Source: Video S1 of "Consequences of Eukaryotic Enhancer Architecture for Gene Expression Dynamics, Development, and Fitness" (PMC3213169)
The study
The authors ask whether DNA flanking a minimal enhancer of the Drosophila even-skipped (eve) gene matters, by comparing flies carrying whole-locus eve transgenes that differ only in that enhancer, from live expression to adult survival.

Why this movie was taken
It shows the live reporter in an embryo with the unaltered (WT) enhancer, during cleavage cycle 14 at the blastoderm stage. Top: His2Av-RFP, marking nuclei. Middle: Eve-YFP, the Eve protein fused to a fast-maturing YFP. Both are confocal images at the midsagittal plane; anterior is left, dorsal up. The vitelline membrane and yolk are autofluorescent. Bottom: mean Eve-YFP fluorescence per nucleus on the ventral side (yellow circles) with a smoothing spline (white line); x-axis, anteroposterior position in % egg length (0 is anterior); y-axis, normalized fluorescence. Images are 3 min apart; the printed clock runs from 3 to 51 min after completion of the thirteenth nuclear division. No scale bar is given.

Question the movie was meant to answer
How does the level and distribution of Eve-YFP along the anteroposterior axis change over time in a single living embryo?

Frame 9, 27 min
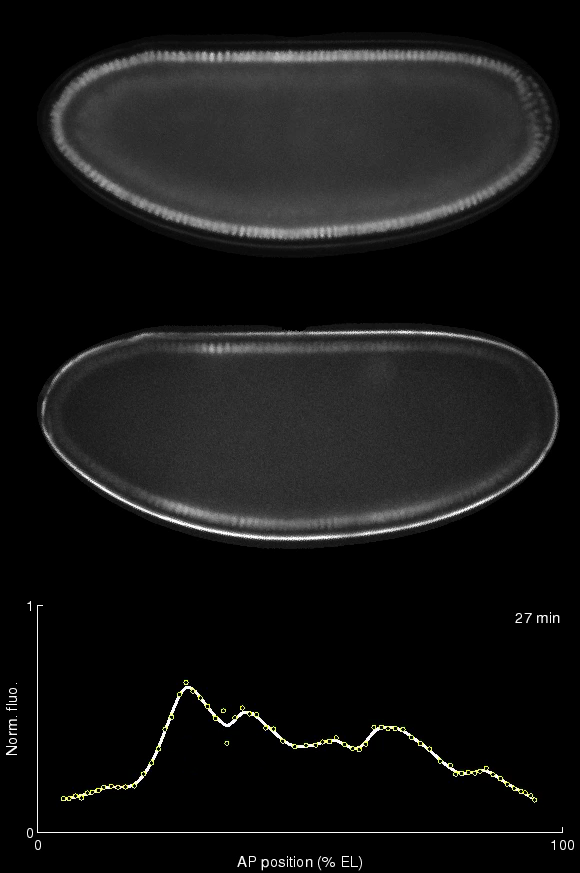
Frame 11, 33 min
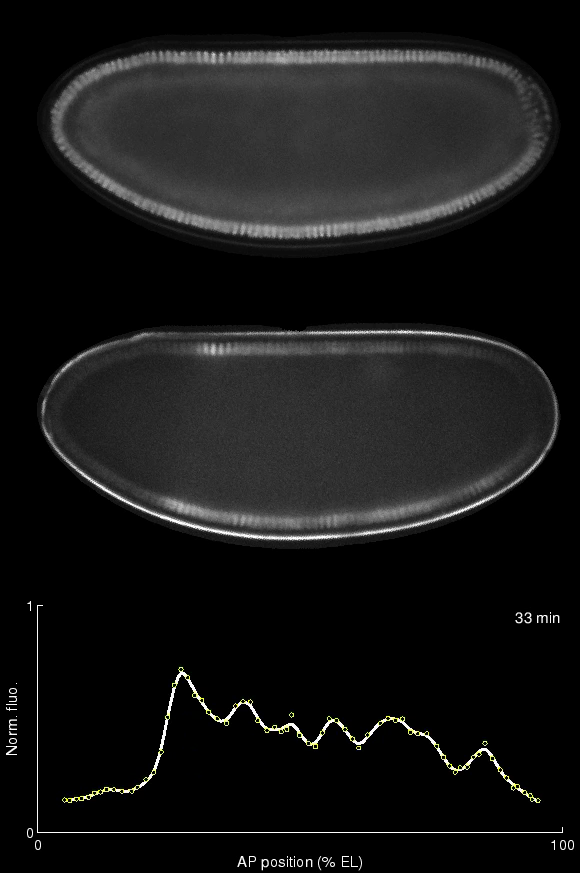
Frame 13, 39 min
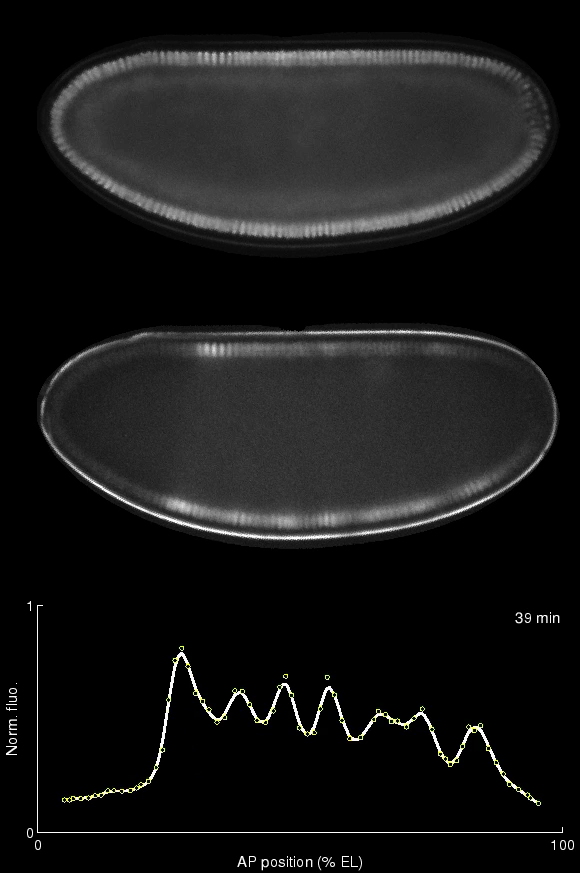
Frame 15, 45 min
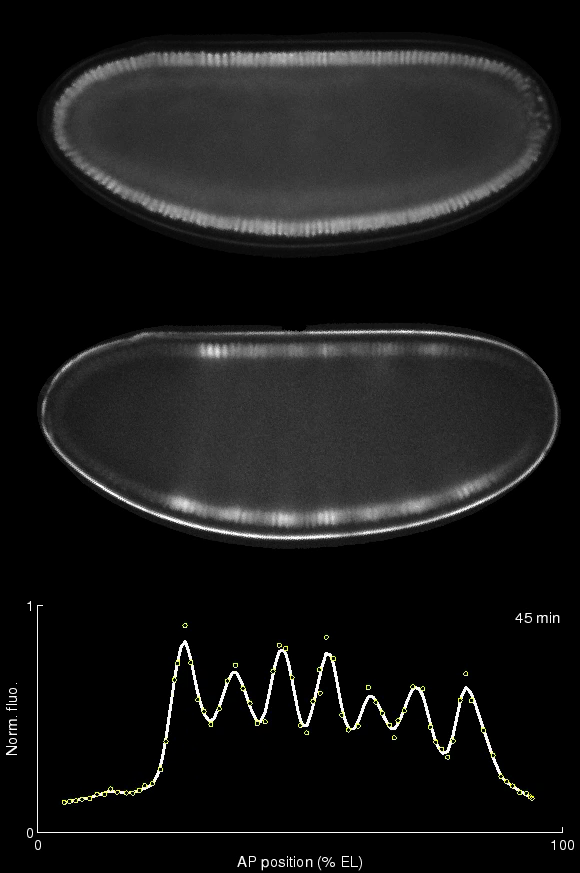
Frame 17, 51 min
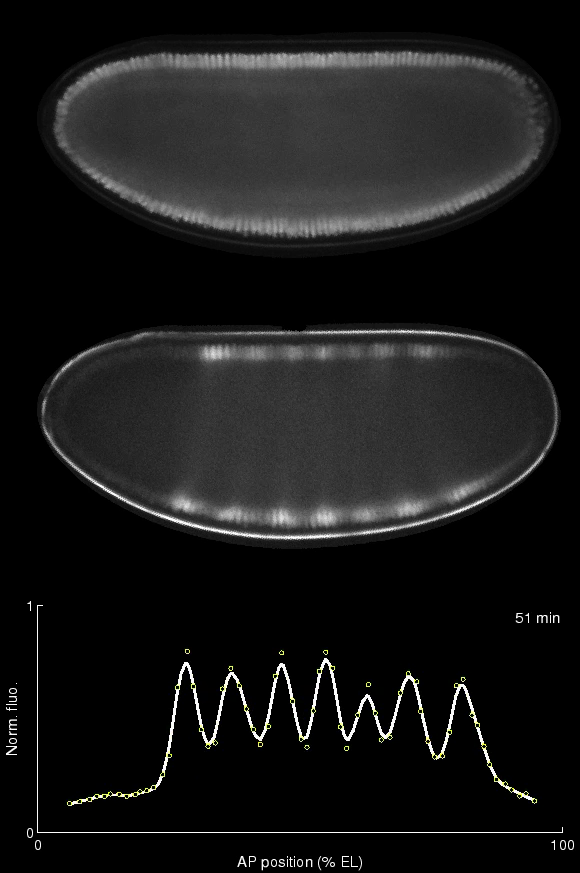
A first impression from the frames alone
Late stripe kinetics group by body position rather than by shared enhancer. Established knowledge: stripes 3 and 7 share one enhancer and stripes 4 and 6 share another. The plots instead pair 3 with 4 and 6 with 7. Stripes 3 and 4 both go from about 0.54 at 36 min to about 0.83-0.89 at 48 min, then fall to about 0.75. Stripes 6 and 7 go from about 0.41-0.46 to about 0.66 at 48 min and hold or still rise at 51 min. Inference: local repressor or activator levels, or a late input common to a region, could outweigh enhancer identity for total protein. Ventral mid-embryo optics could also favour stripes 3 and 4, since they are not the brightest dorsally.

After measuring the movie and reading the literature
Neighbouring stripes match in brightness, less in timing
In one fly embryo the two middle Eve stripes are brighter than the two rear ones, but whether stripes also match their neighbours in timing depends on which side and which frames are compared, so the movie cannot tell whether body position outweighs a shared enhancer.

What cannot be settled comes first. This is one embryo with four relevant stripes, no companion movie and no enhancer-specific reporter, so no cause can be tested.

Eve stripes 3 and 7 share an enhancer, as do 4 and 6 (restated in PMC7864633). The first reader saw late stripes resembling their neighbours instead.

In brightness this is true. Ventral stripes 3 and 4 go from 0.53 at 36 min to 0.81 and 0.86 at 48 min and 0.72 and 0.74 at 51 min; 6 and 7 reach 0.68 and 0.64. Neighbours are about four times closer in level than enhancer partners, on the ventral and the dorsal side, though dividing dorsal YFP by histone removes it. Brightness is uneven from the start: the plot is already higher over the future middle stripes at 3 min.

Timing is less clear. I scaled each stripe to its own mean and compared the three possible pairings in 32 related variants. Neighbours were closest in 16, enhancer partners in 2, and the remaining pairing, which has no biological reason, in 14. Ventrally, without the 51 min frame, neighbours were closest in 0 of 10; with it, in 7 of 10. Dorsally they were closest in 9 of 12, which counts against a purely ventral artefact. Half-rise times lie between 39.0 and 40.0 min.

The last step therefore carries the ventral claim. From 48 to 51 min stripes 3 and 4 fall by 12-13% in the plot while 6 and 7 hold, but stripes 1 and 2 fall too and ventral histone drops by 6-7% everywhere measured. Dividing by histone cancels most of the fall but not the contrast with 6 and 7; dorsally there is no marked fall, yet 6 and 7 still gain.

The source paper gives much of the context. Live profiles lag by 15-20 min and stop before stripes equalise. Three of four printed ventral profiles show 3 and 4 above 6 and 7; INV_MSE does not. Across 12-15 WT embryos, the ratios in Figure S14 imply no gain of stripe 3 over 6 between 36 and 48 min (my approximate reading). Stripe 7 also has a second enhancer.

I conclude that positional grouping of brightness is seen in this embryo. Enhancer partners are not well matched in timing, but neighbours are not reliably matched either. Whether regional inputs, maturation stage or optics explain this is inference.

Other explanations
1. Regional input outweighs enhancer identity (first reader), about 20%. For: levels pair by position; enhancer partners are closest in only 2 of 32 scaled variants; dorsal 9 of 12 for position. Against: ventral 0 of 10 before 51 min, where the biologically unmotivated pairing 3-6 & 4-7 wins 10 of 10; S14 averages show no stripe 3 surge over 6; total protein is not enhancer output.
2. Optics or segmentation alone, about 10%. For: 3 min dome; histone lower posteriorly; ventral histone loss at 51 min. Against: loss equal in centre and posterior; YFP/His still differs at 48 min ventrally.
3. Real end of accumulation in 1, 3 and 4 while 6 and 7 continue, about 15%. For: 6 and 7 gain on 3 and 4 at the last step in plot, image, YFP/His and dorsally. Against: one 3 min step, one embryo; stripe 2 also dips ventrally but rises 5% dorsally.
Not a rival but a flaw in the premise: stripe 7 has two enhancers, eve3+7 and eve2+7 (source), so 3 and 7 need not match.

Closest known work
Nearest: PMC3213169 (source, opened): unequal maturation stated and stripes 3 and 6 plotted relative to 2. What is left as new is only the contrast at the 48-51 min step, unreplicated.
PMC7864633 (opened, parts): MS2 of the whole eve locus, 11 movies; common bursting kinetics across stripes despite five enhancers; 4 and 6 split from one posterior domain, 7 forms de novo, 5 last. Same: all stripes live. Differs: transcription, not protein.
PMC10948998 (opened, passages): stripes 3 and 4, from different enhancers, both change when Kruppel is halved, through neighbouring gap genes. Closest to the positional idea; differs in being a perturbation and transcription.
PMC6145585 (opened, passages): stripe 7 has two shadow enhancers with different Hunchback logic.
PMC5035143 (opened, passages): eve late element acts at phase 3, around gastrulation.

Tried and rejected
First layer-tracing script failed, rewritten. My earlier statement that the pairing disappears or reverses when scaled was too broad: it came from the ventral plot over 36-48 min, and dorsal and longer windows go the other way. My earlier statement that dorsal levels do not group was also wrong. Range-normalised distances also favour position, in the plot (0.076 v 0.114), image (0.077 v 0.091) and dorsal (0.110 v 0.138); these use 30-51 min and so include the last frame. Unscaled gains from 36 min favour position in all 3 undivided sources (dorsal 5.3 v 6.5, third pairing 5.4), but these scale with brightness. Histone division is not a full optical correction: different wavelength, changing signal, fixed offset 35. Saturation rejected: 0 saturated pixels within 6 px of the ventral nuclear line in 4 of 4 frames checked. Bleaching is unlikely: yolk YFP rises from 47.1 to 52.0, and the authors saw attenuation only at 10 s exposure. Searches found no protein-level comparison of enhancer partners; Surkova atlases were not retrieved.

